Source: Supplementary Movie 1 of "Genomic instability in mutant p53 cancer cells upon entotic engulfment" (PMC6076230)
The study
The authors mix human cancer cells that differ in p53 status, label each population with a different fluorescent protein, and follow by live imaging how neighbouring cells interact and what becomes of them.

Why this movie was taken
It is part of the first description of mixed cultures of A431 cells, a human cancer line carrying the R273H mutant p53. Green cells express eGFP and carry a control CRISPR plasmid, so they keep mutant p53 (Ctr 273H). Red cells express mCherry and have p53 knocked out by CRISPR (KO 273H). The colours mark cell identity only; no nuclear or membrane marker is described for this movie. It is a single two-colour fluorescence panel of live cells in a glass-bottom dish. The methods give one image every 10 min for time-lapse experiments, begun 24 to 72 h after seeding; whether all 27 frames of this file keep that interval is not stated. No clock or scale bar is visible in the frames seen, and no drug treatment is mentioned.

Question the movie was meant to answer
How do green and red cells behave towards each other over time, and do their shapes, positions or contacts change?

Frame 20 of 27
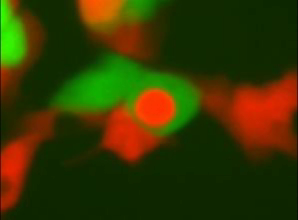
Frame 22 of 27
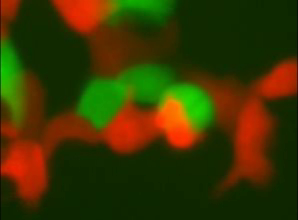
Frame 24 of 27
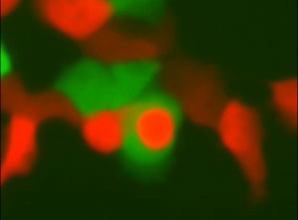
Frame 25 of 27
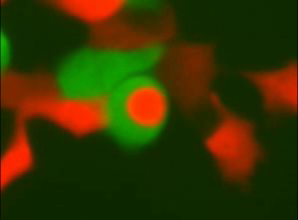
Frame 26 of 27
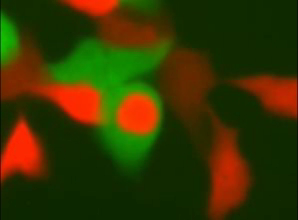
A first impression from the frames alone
Enclosure appears to reverse partly when the host rounds, then re-forms. Seen: the cargo has a full eGFP rim at frame 21. At frame 22 the host is compact and the cargo is a lobed, elongated body with one end free of eGFP. At frame 23 it is spherical with eGFP around it, and at frame 25 it sits in one bounded host. Inference: the pocket may never have sealed, so host cortical tension could squeeze the cargo through an opening, after which respreading covers it again. The lobed shape could instead be an escape attempt by a live cell, or the host cortex may have thinned below detection. Any of these would make internalisation less final than the ring suggests.

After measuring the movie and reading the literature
Swallowed cell bulges out as host rounds up
When a cancer cell that has swallowed a neighbour rounds up, apparently to divide, the swallowed cell is squashed and about a third of its edge loses its visible covering for one frame, then the covering returns and the host stays a single cell.

Whether the pocket truly opens cannot be tested here: there is no membrane marker, outside dye, chromatin marker or z-stack. What follows is about the visible rim.

A mutant-p53 A431 cell (green) has swallowed one daughter of a p53-knockout cell (red). The first reader noticed that the enclosure seems to open briefly. The pixels agree, for one event and one frame. The green rim is complete in frames 19-21, missing over a third of the edge in frame 22, and complete in frames 23-27. In frame 22 the red cell is stretched and lobed (aspect ratio 1.85 against 1.04-1.20 in the other frames) with the same area, so it has not merged with its sister in the mask.

The host explains most of this. Between frames 21 and 22 it becomes compact and bright at about constant total green signal. At frame 23 the green lies in two lobes; from frame 24 one host remains with roughly its whole signal. The green neighbour rounds up at frame 21 and is two cells at frame 22, a normal division for comparison. I infer that the host tried to divide and failed, with the cargo pushed aside.

Four roundings of a loaded host were measured. Rim loss with recovery is strong in two (this movie and Movie 7, where the cargo looks largely outside at frames 36-37 and is ringed from frame 39), weak in one (Movie 8, one frame) and absent in one (Movie 9, where the cargo is stretched more but stays covered). Other roundings in Movies 8 and 9 were not measured.

Some results speak against an opening. The tip reads 49-51 in green, naked red cells 40-43, background 35-37: blur or a thin film. Movie 9 shows that squeezing need not uncover. Red signal between sister and cargo is high at frames 22-24, so a pull by the sister is not excluded, though it is also high at frame 20 with a full rim.

The paper reports that inner cells disrupt host division and that some escape, and prints stills of displaced cargo (Fig. 3c, 3f), without remarking on temporary uncovering in what I read. Its stills of this movie end at a panel like frame 21, just before the event. Figs 2 and 4-7 and the Supplementary Fig. 2 image were not opened. The nearest paper opened, PMC9816111, reports inner cells that persist or are expelled during host mitosis in mouse cortex. The possibly new part is return of the rim around the same cargo in the same host.

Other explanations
What the gap is (three exclusive readings, given that it is real):
1. Sealed pocket with a host film below detection, about 45%. For: tip eGFP 49-51 against 40-43 in naked cells; Movie 9 stretches more with its rim intact; no optical section. Against: the excess may be blur from the bright host; Movie 7 rim falls to 3-5 on background 0.
2. Pocket open, cargo partly leaves and is covered again, about 30%. For: gap over a third of the edge; Movie 7 cargo looks largely outside the host at f36-37. Against: complete rim before and after; tip eGFP; no membrane marker or outside dye.
3. Cargo displaced over or under the host and seen from above, about 25%. For: eGFP over the cargo rises at f22-23. Against: one end extends beyond the host outline.
What drives it (rivals to host rounding):
4. Active escape by a live cargo, about 10%. For: lobed shape; escape occurs in Movie 3. Against: coincides with host rounding; cargo is round and inside for the remaining frames.
5. Pull by the outside sister, about 10%. Red between sister and cargo is high at f22-24 (173, 153, 109) and low at f21 and f25 (51, 28), which fits; but it is also high at f20 (157) with a full rim. Not excluded.
6. Mask, codec or clipping artefact, under 5%: area constant, similar gap in another movie.

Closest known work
Nearest: PMC9816111 (opened at passages): mouse Pals1-mutant cortex; inner cells persist through host mitosis in 57% and are expelled in about 19%, at any stage of mitosis, and disturb cytokinesis. Differs: no re-covering by the same host in the passages read; other tissue.
PMC6076230 (source, opened): same cells; disrupted host divisions, escape, stills of displaced cargo; no statement of reversible uncovering in what I read.
PMC5624876 (opened at passages): entosis stages in A431; suggests absent junctions may explain release in some cases; not tied to host mitosis there.
PMC5505699 (opened at passages): mitosis of the inner cell drives entry; hosts prone to division failure.
Krajcovic 2011 and Overholtzer 2007 were seen only as citations; not opened.
Left as possibly new: loss of the visible rim at host rounding followed by its return around the same cargo in the same host.

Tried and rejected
Merged mask of cargo and sister: rejected, area constant. Repeated frames: none. Completed host division with one daughter hidden in the upper green mass: unlikely, the host would keep about 133k eGFP but keeps 246k-314k (hand-drawn line, touching cells). Bare tip: not shown, it reads slightly above naked cells. Sister tether: undecided. Movie 9 as exposure: rejected, rim stays. Tracker errors: Movie 9 frames 5 and 18 merged cells and were not used. In Movie 7 the dim interphase host lies near the threshold (minimum 42-43, threshold 45), so coverage of 0.88-0.96 before rounding is an underestimate; the fall to 3-5 is not. Thresholds were set per movie. A check failed on a library argument and was rerun as a check.

